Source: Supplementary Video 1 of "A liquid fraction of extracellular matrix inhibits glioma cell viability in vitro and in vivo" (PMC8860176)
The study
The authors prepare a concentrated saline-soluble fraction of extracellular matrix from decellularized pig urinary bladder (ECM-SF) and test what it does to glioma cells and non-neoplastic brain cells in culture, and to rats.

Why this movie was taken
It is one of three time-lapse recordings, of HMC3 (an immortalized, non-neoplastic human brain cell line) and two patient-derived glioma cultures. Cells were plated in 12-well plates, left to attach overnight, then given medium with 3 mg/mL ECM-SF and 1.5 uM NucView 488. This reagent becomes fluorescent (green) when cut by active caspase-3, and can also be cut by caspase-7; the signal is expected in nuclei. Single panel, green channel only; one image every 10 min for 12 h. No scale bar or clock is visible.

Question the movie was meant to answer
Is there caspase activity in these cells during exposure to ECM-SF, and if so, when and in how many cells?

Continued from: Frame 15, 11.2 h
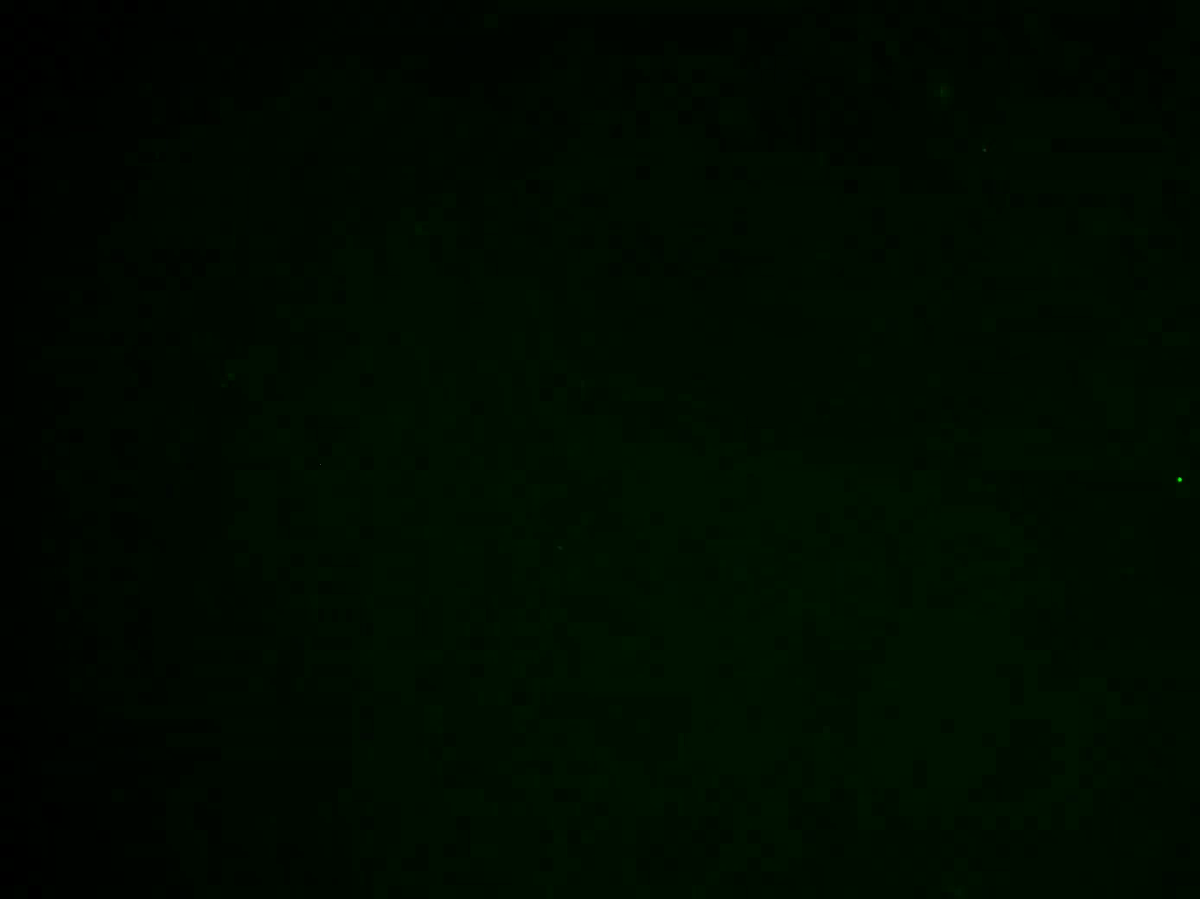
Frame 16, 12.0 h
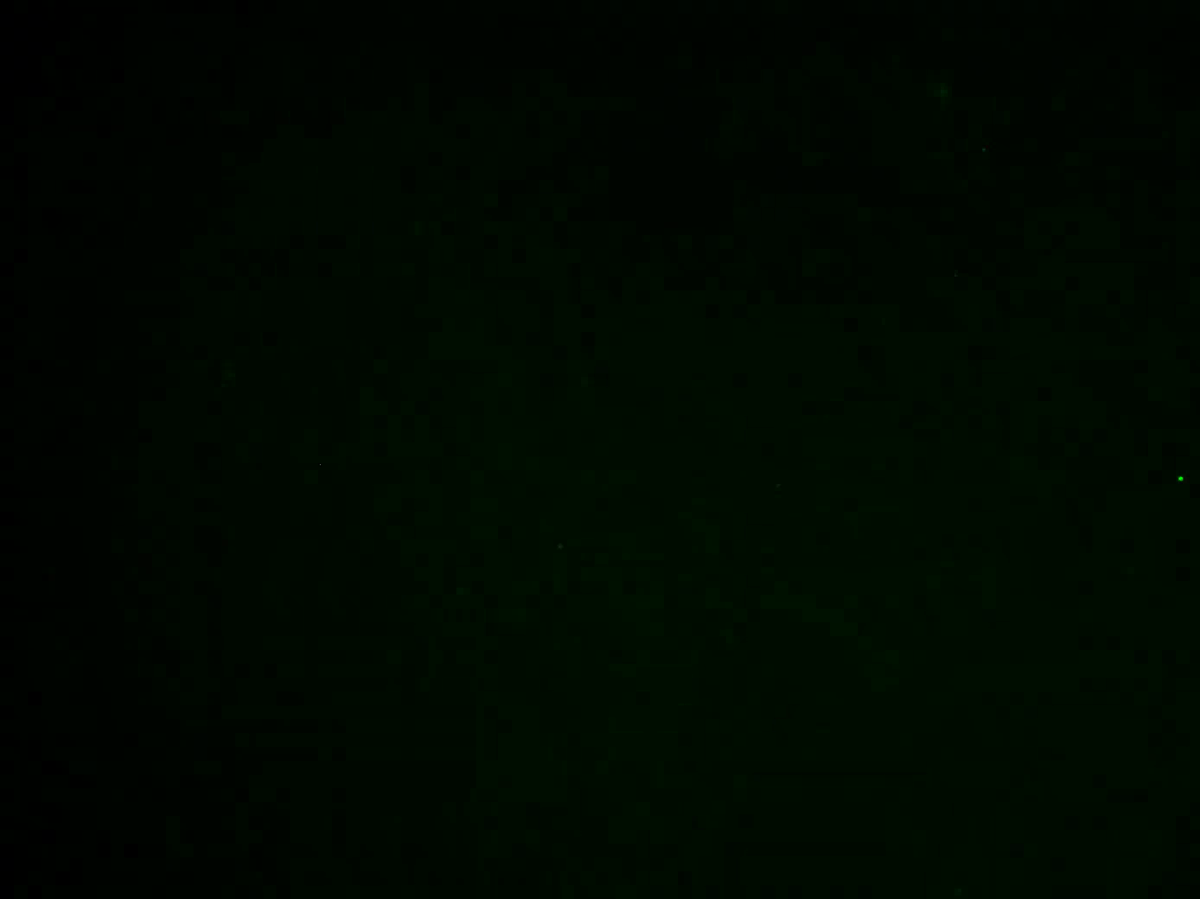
The cells reach 2.5 h in the recording (sixteenth image) without a detectable wave of executioner caspase activity. No nucleus-sized signal appears in the last 10 min, and the candidate near the upper edge stays weak and in place instead of gathering freed NucView. The point at the side edge stays tiny and shows no clear further gain, which still favours a particle over an apoptotic remnant. A few other pinpoints become barely visible together across the field. They are far smaller than the candidate, so focus, compression or the darker background is a likelier cause than several cells activating caspase-3 or -7 at once.

HMC3 cells therefore tolerate the first 2.5 h of recorded ECM-SF exposure without visible executioner activation, perhaps because the matrix components do not engage either initiator route strongly enough. This is only about a fifth of the planned 12 h, so it does not separate resistance from delay: in the companion recording of 1119 glioma cells, sustained nuclear labelling also has not begun by this point, whereas the 0319 glioma culture already shows about twenty labelled nuclei. Without a cell count the movie does not show survival, and weak or caspase-independent death remains possible.

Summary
NucView 488 reports executioner caspases: active caspase-3 or -7 cuts its DEVD peptide, and the freed dye binds DNA and lights the nucleus. HMC3 cells show no such response across the population during 12 h in ECM-SF. The notes follow images 1 to 16, which at one image per 10 min are the first 2.5 h; the rest of the 73 images were also checked. At 0 h there are a few faint, diffuse spots, most of them lost within 40 min. The candidate nucleus near the upper edge clears up by 1 h, gains nothing lasting, and is last plain at 3.8 h, as the background reaches black; it fits an old dead cell or debris. The side-edge point shifts during the first 1.5 h, then nearly holds its place to 12 h, flickering, and is smaller than the labelled nuclei in the glioma recordings. The main late event is small: from 7.8 h a few new, roughly nucleus-sized signals appear in the lower part of the field, singly or in pairs, and each fades within about 40 min. Most cells therefore probably kept their executioners inactive, with survival signalling and inhibitors such as XIAP as possible but untested reasons.

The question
Caspase activity is at most rare and late. No nucleus lights up and stays lit. Brief nucleus-sized signals come at 7.8, 9.5, 10.3 (a pair), 10.8 to 11.2 (two places) and 11.8 h, never more than two at a time. Those from 9.5 h lie mostly at one place, so they may be the same few objects returning. They could be caspase-positive dying cells, loosely attached and moving through focus, or labelled debris; there is no wave. The glioma recordings show that the assay and imaging can work: with the same counting, 1119 cells begin lasting nuclear labelling at about 5 h, rise after 7.5 h and end with about 20 labelled nuclei, and 0319 cells have about 20 by 2.5 h and over 200 by 12 h (touching nuclei counted together). Almost all of those nuclei stay lit. A strong response in HMC3 within 12 h is therefore unlikely. Without visible cells there is no denominator, so unequal plating cannot be excluded, and weak, later or caspase-independent death remains possible. An earlier abstract by the same group reported similar sparing of CHME5 cells (PMC6799788).

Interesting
First, the diffuse signal falls almost to black by about 4 h. It also falls in both glioma recordings, so it is not a sign of HMC3 health. Photobleaching of medium or reagent is likely; settling or uptake of matrix components is less so (moderate confidence in bleaching). Cell-free wells with and without ECM-SF would separate these. Once the background is black, very weak nuclei may be lost too.

Second, the late signals fade, although freed dye should stay on DNA. Dying cells may round up, loosen and leave focus, or neighbours may engulf them, since HMC3 cells can phagocytose particles (PMC10299308) (low confidence). Phase contrast, focal stacks and a membrane stain would tell.

Third, the side-edge point moves early, then stays and flickers. It could be a particle settling on a cell or the plastic, or a trapped apoptotic fragment (low confidence in the fragment). A DNA and membrane stain would tell. All points vanish together in a few images, for example near 4.4 and 6.0 h, which is a recording fault, not biology.

